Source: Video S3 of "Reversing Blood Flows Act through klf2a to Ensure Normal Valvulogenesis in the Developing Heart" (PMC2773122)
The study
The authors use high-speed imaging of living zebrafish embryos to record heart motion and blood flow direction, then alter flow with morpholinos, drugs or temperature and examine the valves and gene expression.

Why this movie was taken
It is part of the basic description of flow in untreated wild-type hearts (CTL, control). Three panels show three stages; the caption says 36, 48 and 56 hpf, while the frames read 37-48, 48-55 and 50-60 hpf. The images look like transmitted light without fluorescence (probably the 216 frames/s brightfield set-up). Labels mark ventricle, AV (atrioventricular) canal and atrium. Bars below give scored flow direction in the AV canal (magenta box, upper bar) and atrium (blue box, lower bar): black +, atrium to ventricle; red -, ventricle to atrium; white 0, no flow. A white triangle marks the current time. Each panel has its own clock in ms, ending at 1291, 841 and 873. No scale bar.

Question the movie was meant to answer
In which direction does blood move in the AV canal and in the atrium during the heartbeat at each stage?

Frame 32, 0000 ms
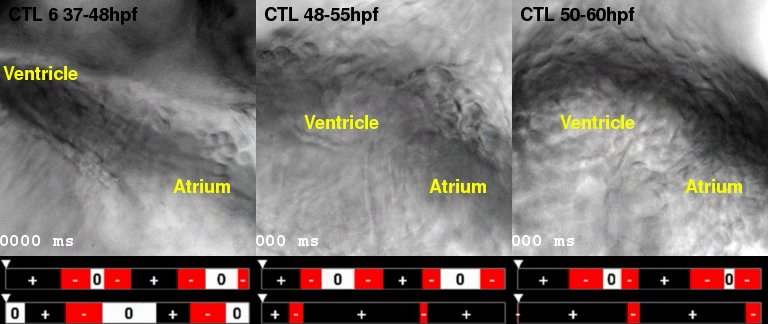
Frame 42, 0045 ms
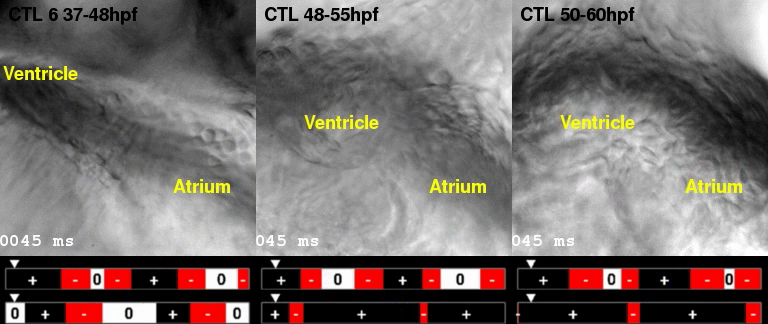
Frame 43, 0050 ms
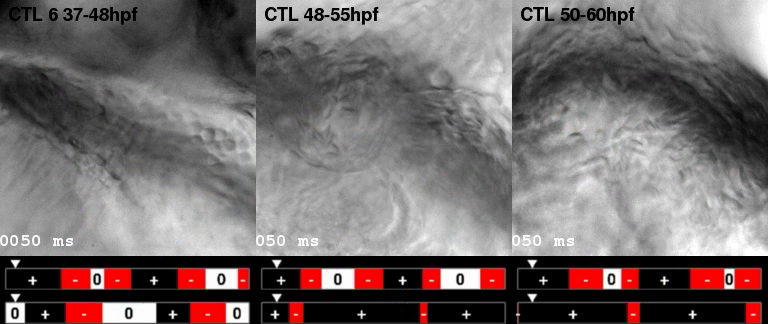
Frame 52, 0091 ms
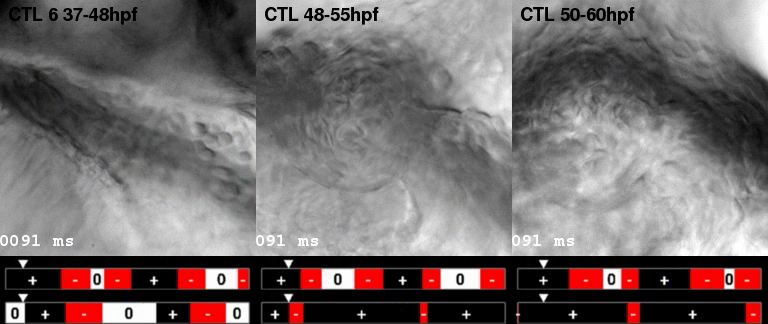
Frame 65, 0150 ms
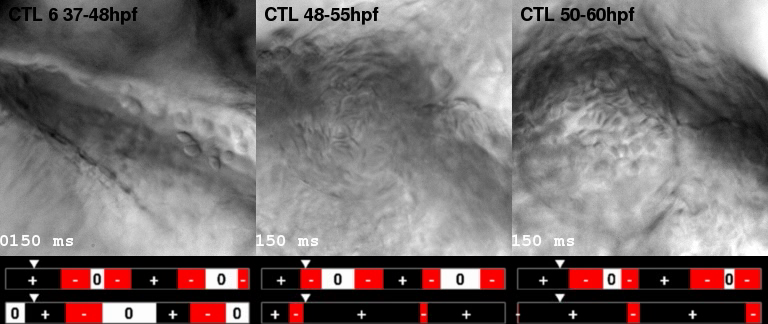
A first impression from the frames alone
Ventricle begins to fill before the scored atrium moves, suggesting suction. Seen: the canal is scored forward for about 100-130 ms before the atrium. A cell parked in the canal starts toward the ventricle at about 655 ms, atrial cells creep after it, and a cell from the atrial mouth crosses most of the canal by about 790 ms, before atrial flow is scored forward near 800 ms. Inference: elastic recoil of the relaxing ventricle draws in the first blood. Contraction of atrium outside the box, or venous pressure, could do the same.

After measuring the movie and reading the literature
Blood in the heart canal turns first
In one young zebrafish heart, over one heartbeat, a blood cell in the channel between the chambers turned toward the ventricle tens of milliseconds before four atrial cells followed; most of the much longer delay marked on the movie comes from atrial flow being scored as zero while cells already moved, and the cause of the first movement was not tested.

In the youngest heart of this movie, before valves exist, the authors' bars say that blood in the atrioventricular canal runs toward the ventricle about 150 ms before atrial blood does. The first reader suspected suction by the relaxing ventricle. The tests that would settle this (pressure, chamber volume, a silenced atrium) were not made, so the cause is inferred.

The order is there, in one beat of one embryo; the size is mostly scoring. A canal cell, thrown backward by ventricular contraction, stops at about 630 ms and is moving forward by 650 ms; it reaches the ventricle by about 710 ms. Four of four tracked atrial cells start later, at 664, 668, 695 and 723 ms, yet the atrial bar stays at 'no flow' until 818 ms. The measured delay is 15-75 ms, and slower flow in a wide atrium could account for some of that.

Wall motion does not decide the cause. An inner ventricular wall feature turns outward at 655-665 ms, close to the cell's reversal, which fits early relaxation. But canal tissue is already drifting toward the atrium from 609-645 ms, the outer ventricular wall closes until about 720 ms, and the atrial mouth shortens along its axis at the same time, as it would if the atrium pulled. The deep atrial cell starts as early as those at the mouth, which a pull from downstream would not predict.

Video S1, another embryo at 36 hpf, tips the balance slightly. There the atrial inflow end keeps its width until 410 ms, well after canal flow is scored forward at about 345 ms, and atrial texture moves first near the mouth and later deeper. Its area measure is imperfect: the ventricular half gains 22-25% of its area while flow is still scored backward, so only about 35% of the gain can be placed between forward flow and visible atrial contraction. I put ventricular relaxation as the initiator at about 55%, atrial pull at 25%, and venous or recoil pressure at 20%. In the movie's two older hearts the scored lag is absent.

The idea is not new. Figure 1A plots the lag and the text speaks of an E wave 'due to ventricular suction'. What is left is a caution: the plotted atrial onset at this stage is about 100 ms later than the cells' own movement, in the one embryo measured.

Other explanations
1. Scoring and geometry explain most of the 150 ms lag: about 90% for that part. SEEN: 3 of 4 atrial cells move by 700-718 ms (5 px), against a bar change at 818 ms. INFERENCE: a wide atrium feeding a narrow canal looks slow. It does not by itself explain the 15-75 ms order, although slower atrial cells would also cross a 1 px threshold later, so even that order may partly be a speed effect.

2. Atrium contracting along its axis or upstream, out of view, pulls the canal over the blood: about 25%. FOR: at 640-700 ms axial wall speed in the upper lane falls from 57-119 px/s at x=130-150 to 4-35 px/s at x=190-210, so the atrial mouth shortens as the first cells move; canal tissue moves first; the deep atrial cell moves as early as mouth cells. This partly meets the first reader's refutation test. AGAINST: a lengthening ventricle pushing gives the same profile; in S1 the inflow end is static until about 410 ms. Contraction further upstream was not in view.

3. Venous pressure, or recoil of an atrium stretched by regurgitation: about 20%. FOR: the canal cell had just been thrown back. AGAINST: deep texture in S1 is still while mouth texture moves (integer-pixel matching, one plane). Cannot be excluded without pressure.

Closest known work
PMC2773122 (source, opened) is the nearest: same lag plotted in Fig. 1A and suction named as the cause of the E wave. Left over: cell and wall timing in one beat, and that the plotted atrial onset is about 100 ms late compared with the cells.
PMC3751826 (opened at passages): zebrafish CFD and PIV; forward AV flow is assigned to atrial systole and reversal to ventricular systole; no pre-atrial phase in the passages read.
PMC6831700 (opened at passages): same +/0/- scoring at 4 dpf; the passages do not treat filling.
Forouhar et al. 2006 (Science 312:751, embryonic heart tube as a dynamic suction pump): not opened, seen as a reference; a lead only.
PMC4002238 (abstract only): suction-initiated E wave, clinical diastolic function.

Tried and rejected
Canal-cell template tracking failed after 655 ms (jumped to wall texture); kymographs used for the run. Ventricular widths in S1 at s=25 and 40 saturated and bright area began to rise before forward flow, so neither is a clean filling measure; my first figure of 55-60% filled before atrial contraction is withdrawn. Wall speed alone cannot separate atrial pull from ventricular push. Mouth-to-deep recruitment as a signature of suction: seen in S1, not in the main movie. The outer ventricular wall as the only relaxation marker was rejected, because an inner feature turns about 60 ms earlier.

